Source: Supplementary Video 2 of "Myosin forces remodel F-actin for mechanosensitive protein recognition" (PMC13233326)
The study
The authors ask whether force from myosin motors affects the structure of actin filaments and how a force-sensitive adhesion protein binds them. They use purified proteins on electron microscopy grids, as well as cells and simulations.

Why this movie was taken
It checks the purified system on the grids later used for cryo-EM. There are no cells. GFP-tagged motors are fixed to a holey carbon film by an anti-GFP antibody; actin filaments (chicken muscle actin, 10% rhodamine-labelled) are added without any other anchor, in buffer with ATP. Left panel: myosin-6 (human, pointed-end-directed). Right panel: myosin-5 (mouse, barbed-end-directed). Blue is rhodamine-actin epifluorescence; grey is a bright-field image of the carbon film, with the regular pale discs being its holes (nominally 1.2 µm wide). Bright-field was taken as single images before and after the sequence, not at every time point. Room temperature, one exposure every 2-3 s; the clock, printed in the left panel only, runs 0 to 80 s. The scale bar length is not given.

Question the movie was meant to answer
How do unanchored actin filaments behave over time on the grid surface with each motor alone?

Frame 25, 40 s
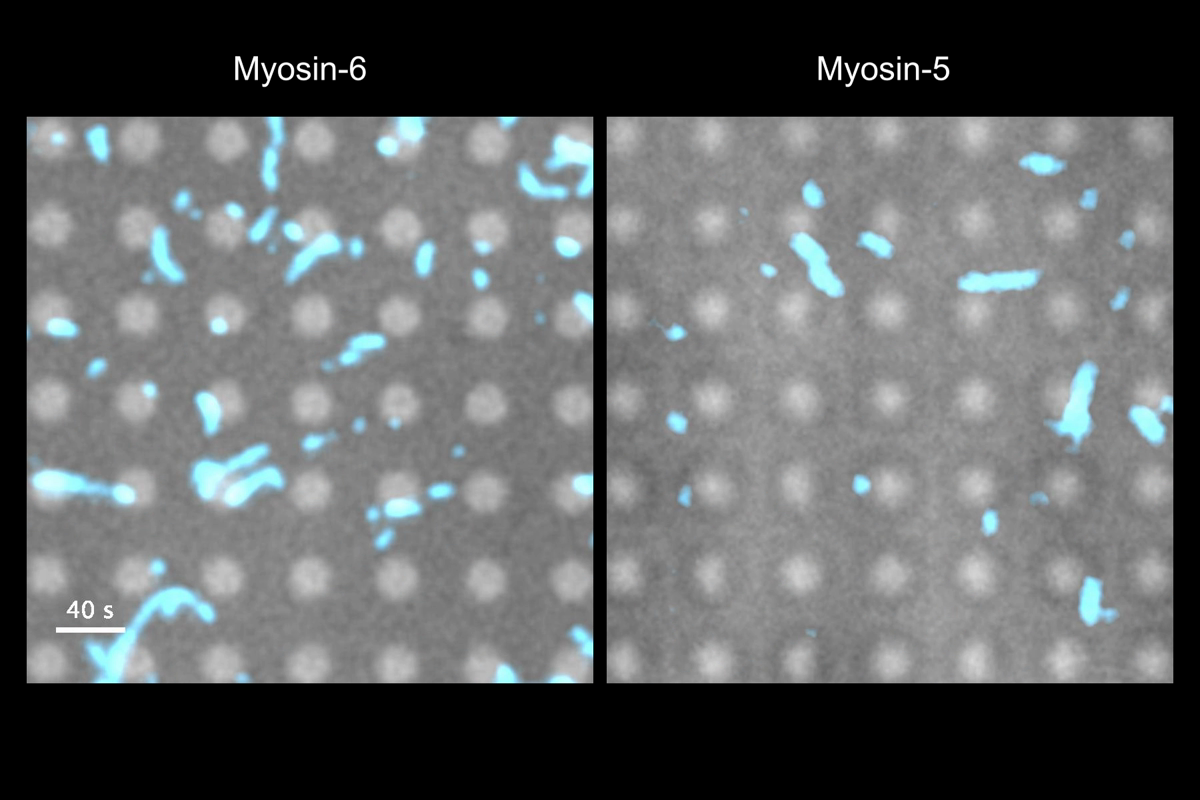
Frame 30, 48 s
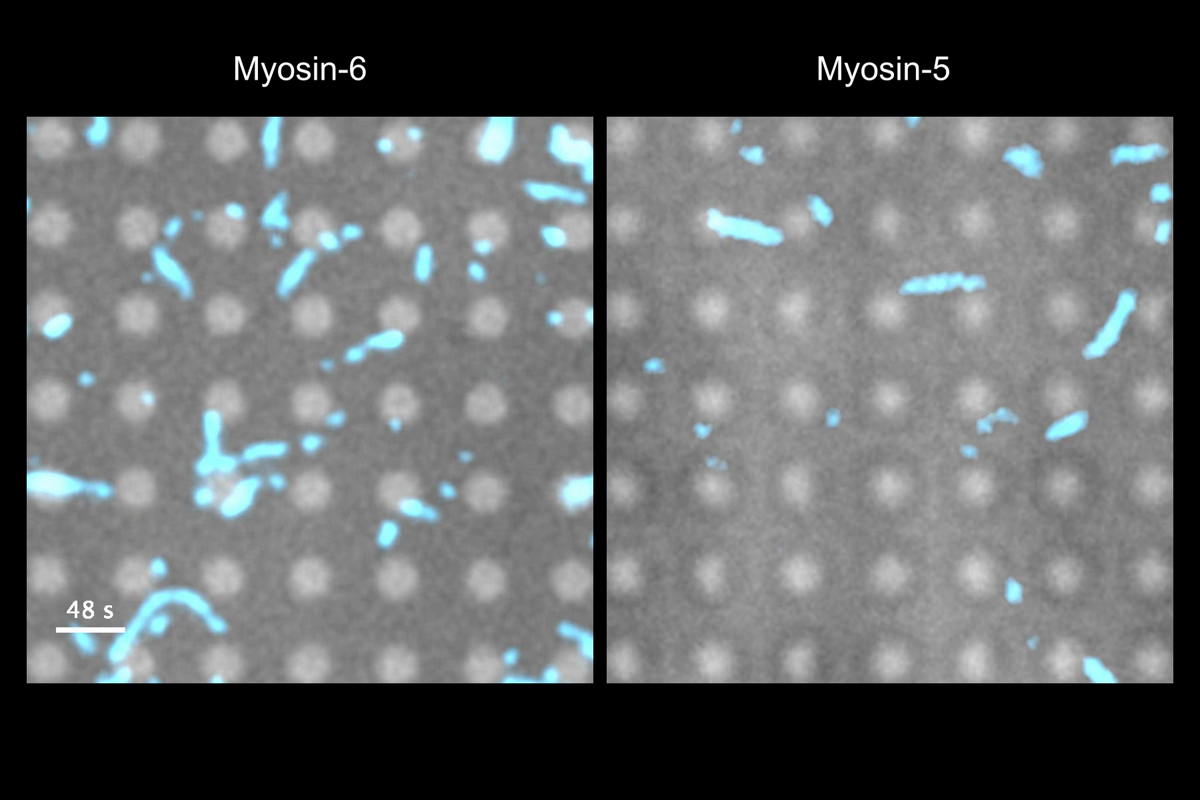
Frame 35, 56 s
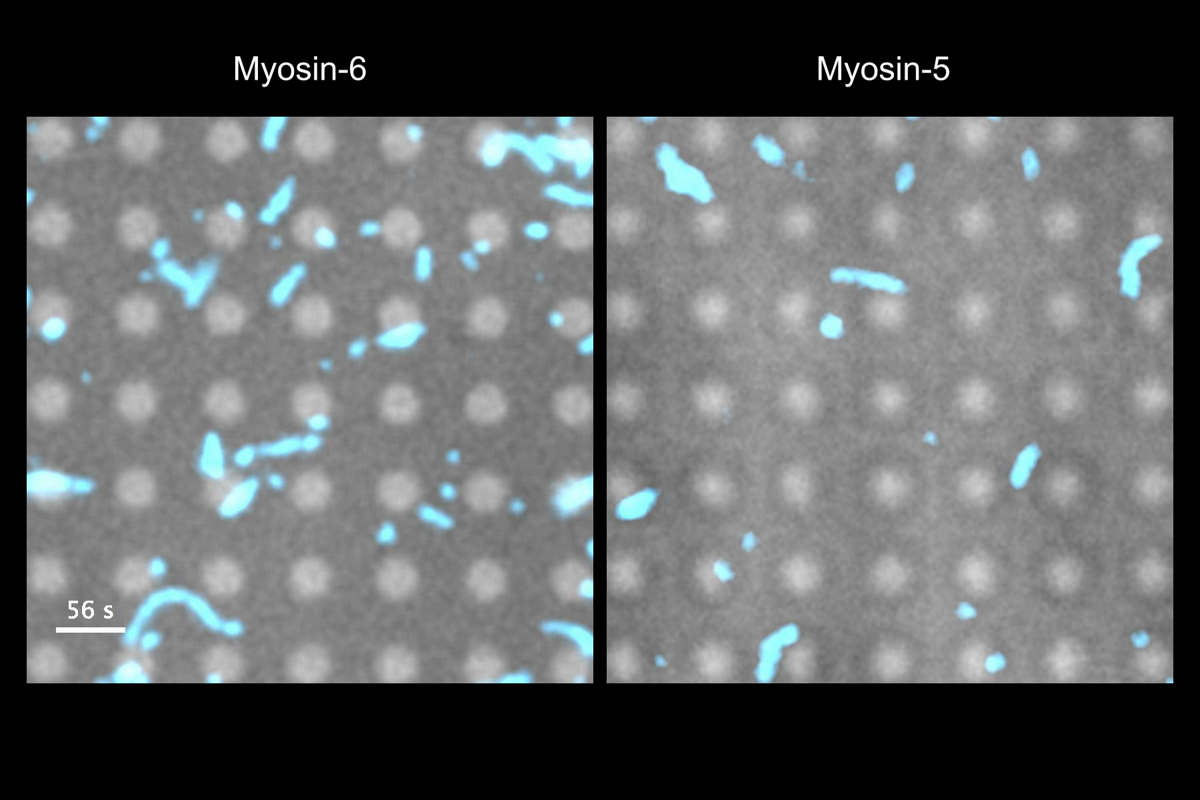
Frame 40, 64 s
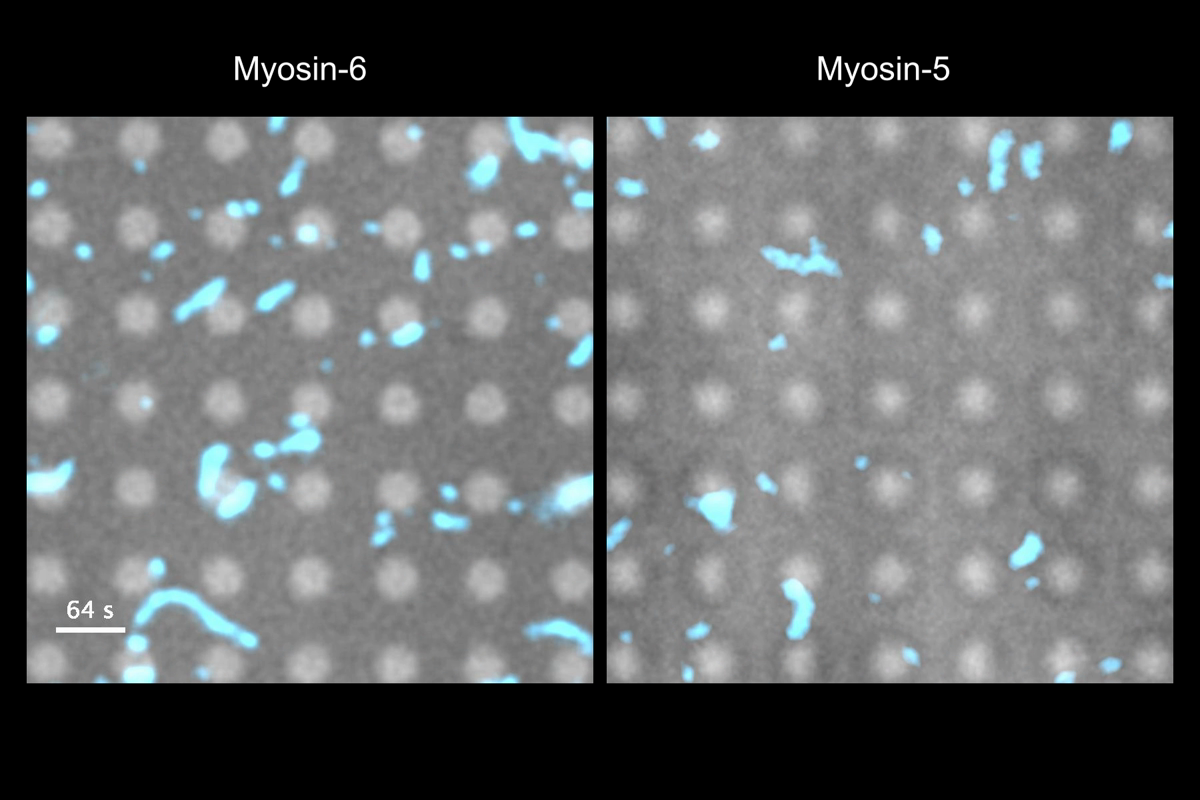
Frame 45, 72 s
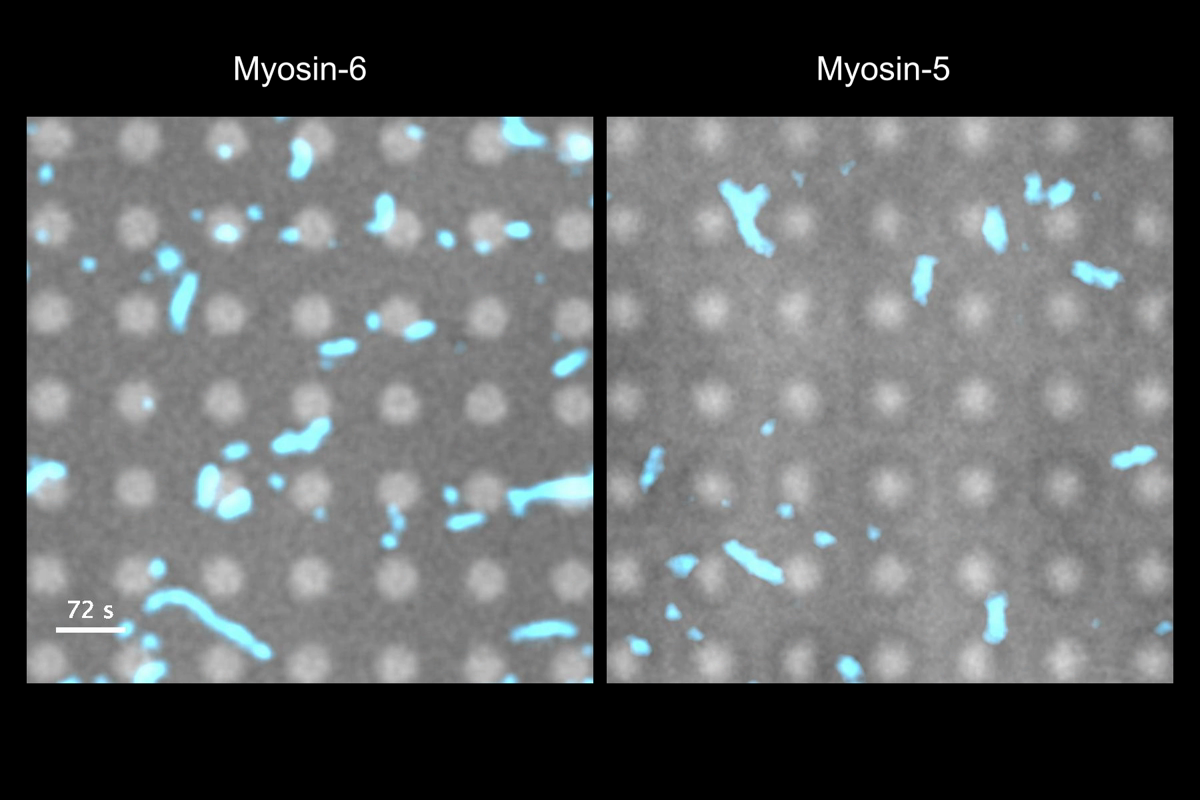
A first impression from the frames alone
A gliding myosin-6 strand leaves a line of beads, the rearmost staying put while the front moves on. Seen: a two-lobed strand glides up and right. From about 38 s small pieces separate from its rear, so by 44-50 s one bright piece and two smaller ones lie in a row. The rearmost dim bead stays in place to 80 s, and the middle one lingers and later moves off. A similar row lies beside the central clump at 50-56 s. Inference: if a stuck point held the rear while motors pulled the front, an unanchored filament could bear local tension and break. This goes beyond general unbundling because order, line and a fixed rear piece are all visible. Shearing of a pre-existing overlap is still the main alternative. Fragmentation in gliding assays is established in general, but a cut is not resolved here.

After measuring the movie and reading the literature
Rear actin bead was probably already there
In the one event examined, a gliding actin strand seems to leave a fixed bead behind it, but a similar dim spot was already at almost the same place before the strand arrived, so the bead is not good evidence that the strand broke.

What cannot be tested comes first. The display is clipped in the strand, so intensity before and after separation cannot be compared, and nothing marks filament ends. All of this concerns one event.

The proposal was that an unanchored actin strand on myosin-6 was held at its rear, pulled at its front, and broke into a line of beads whose last member stayed put. The line is real. A dim rear bead, a brighter middle piece and the front piece lie in order, the dim bead stays to the end, and the middle piece pauses and later leaves.

The inference from the fixed rear bead fails. In both distinct frames before the strand reached that place, a dim spot already sat two to three pixels, about 70 nm, from where the bead is later seen. At frame 1 its fitted width equals that of the later bead. A random point would lie that close to a dim spot about 0.3% of the time. A second strand later passes and the bead remains. I therefore read it as a scrap already on the film.

Some measurements go against this. The later bead is brighter than the first spot, so actin may have been added to it. A local maximum near the site while it was covered is only weakly more frequent than elsewhere along the strand. Most other stationary sites in the panel were not occupied at the start, and several are small pieces that glided in and stopped. No stationary track was found with myosin-5. The cause of that difference is untested.

The middle piece did come away from the strand, but a cut is not shown. The strand is kinked and two-lobed early. Its core shortens from 65 to 50 pixels and its parts later span about 75, as overlapping filaments sliding apart would do. A bright hole, clipping and bending weaken this. The second row, by the central clump, forms by convergence.

The authors use this movie only to show gliding and assign breakage to opposed motors or anchored filaments. The nearest result is their own Video 4, where a myosin-6 strand visibly opens a gap. Breakage without anchors is known for myosin II.

Nothing new is established. The likely account is a scrap uncovered by a passing strand, plus pieces sliding apart; snagging or a cut at the middle bead stays possible. Unclipped data with sparse two-colour filaments would decide.

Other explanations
1. Rear bead is a fragment broken off a held strand (first reader). For: order, line, fixed rear. Against: the site was already occupied. About 3%.
2. Actin from the strand was added to a scrap already there, or replaced it at the same sticky site. For: later bead brighter; spot not resolvable while covered. Against: same width, near-equal place. About 7%.
3. Landing from solution or a fixed optical defect. Against: present at 0 s, uncovered as the tail moves off at frames 21-23, neutral underlay, fluctuating brightness. About 2%.
4. The middle bead alone was cut from the strand. For: it parts from the front by frames 29-35. Against: two-lobed outline and changing overlap earlier. About 10-15%; not resolved.
5. Snagging on the scrap helped the lobes part. Compatible with the best explanation; no force readout, so untested.

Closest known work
Nearest: PMC13233326 (source, opened). Video 4 shows rupture of filaments held at one end under myosin-6. Same motor and grid; differs in deliberate anchors and a visible gap in a continuous strand.
PMC4995457 (opened): filaments gliding on HMM break stochastically, attributed to stress between force-bearing and rigor heads. Same idea of local holding without an anchor; differs in motor (myosin II) and in following real breakage.
PMC7948409 (opened): myosin-driven fragmentation raises filament number over time and depends on HMM density. Myosin II, with or without gelsolin.
Abstract in search only: PMC3545444 (myofilaments fragment membrane-bound actin by buckling); PMC6494787 (non-functional heads and motility).
Left as new: nothing established.

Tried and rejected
Intensity conservation: invalid, clipped. Drift from holes: uninformative, one still. My earlier statement that immobile scraps left in place make this expected was too broad: the 20 stationary myosin-6 tracks are 19 sites (one counted twice), against 0 with myosin-5, and of 8 sites checked as pictures several are small pieces that glide in and stop. Whether any other site is a true shed fragment was not resolved. Persistence of all peaks (28% vs 2%) is inflated by clumps and differing speed. The local maximum under the strand was demoted after the control. First search window put the frame-1 peak on its edge; re-centred. A speed in a check took frames for seconds; discarded.

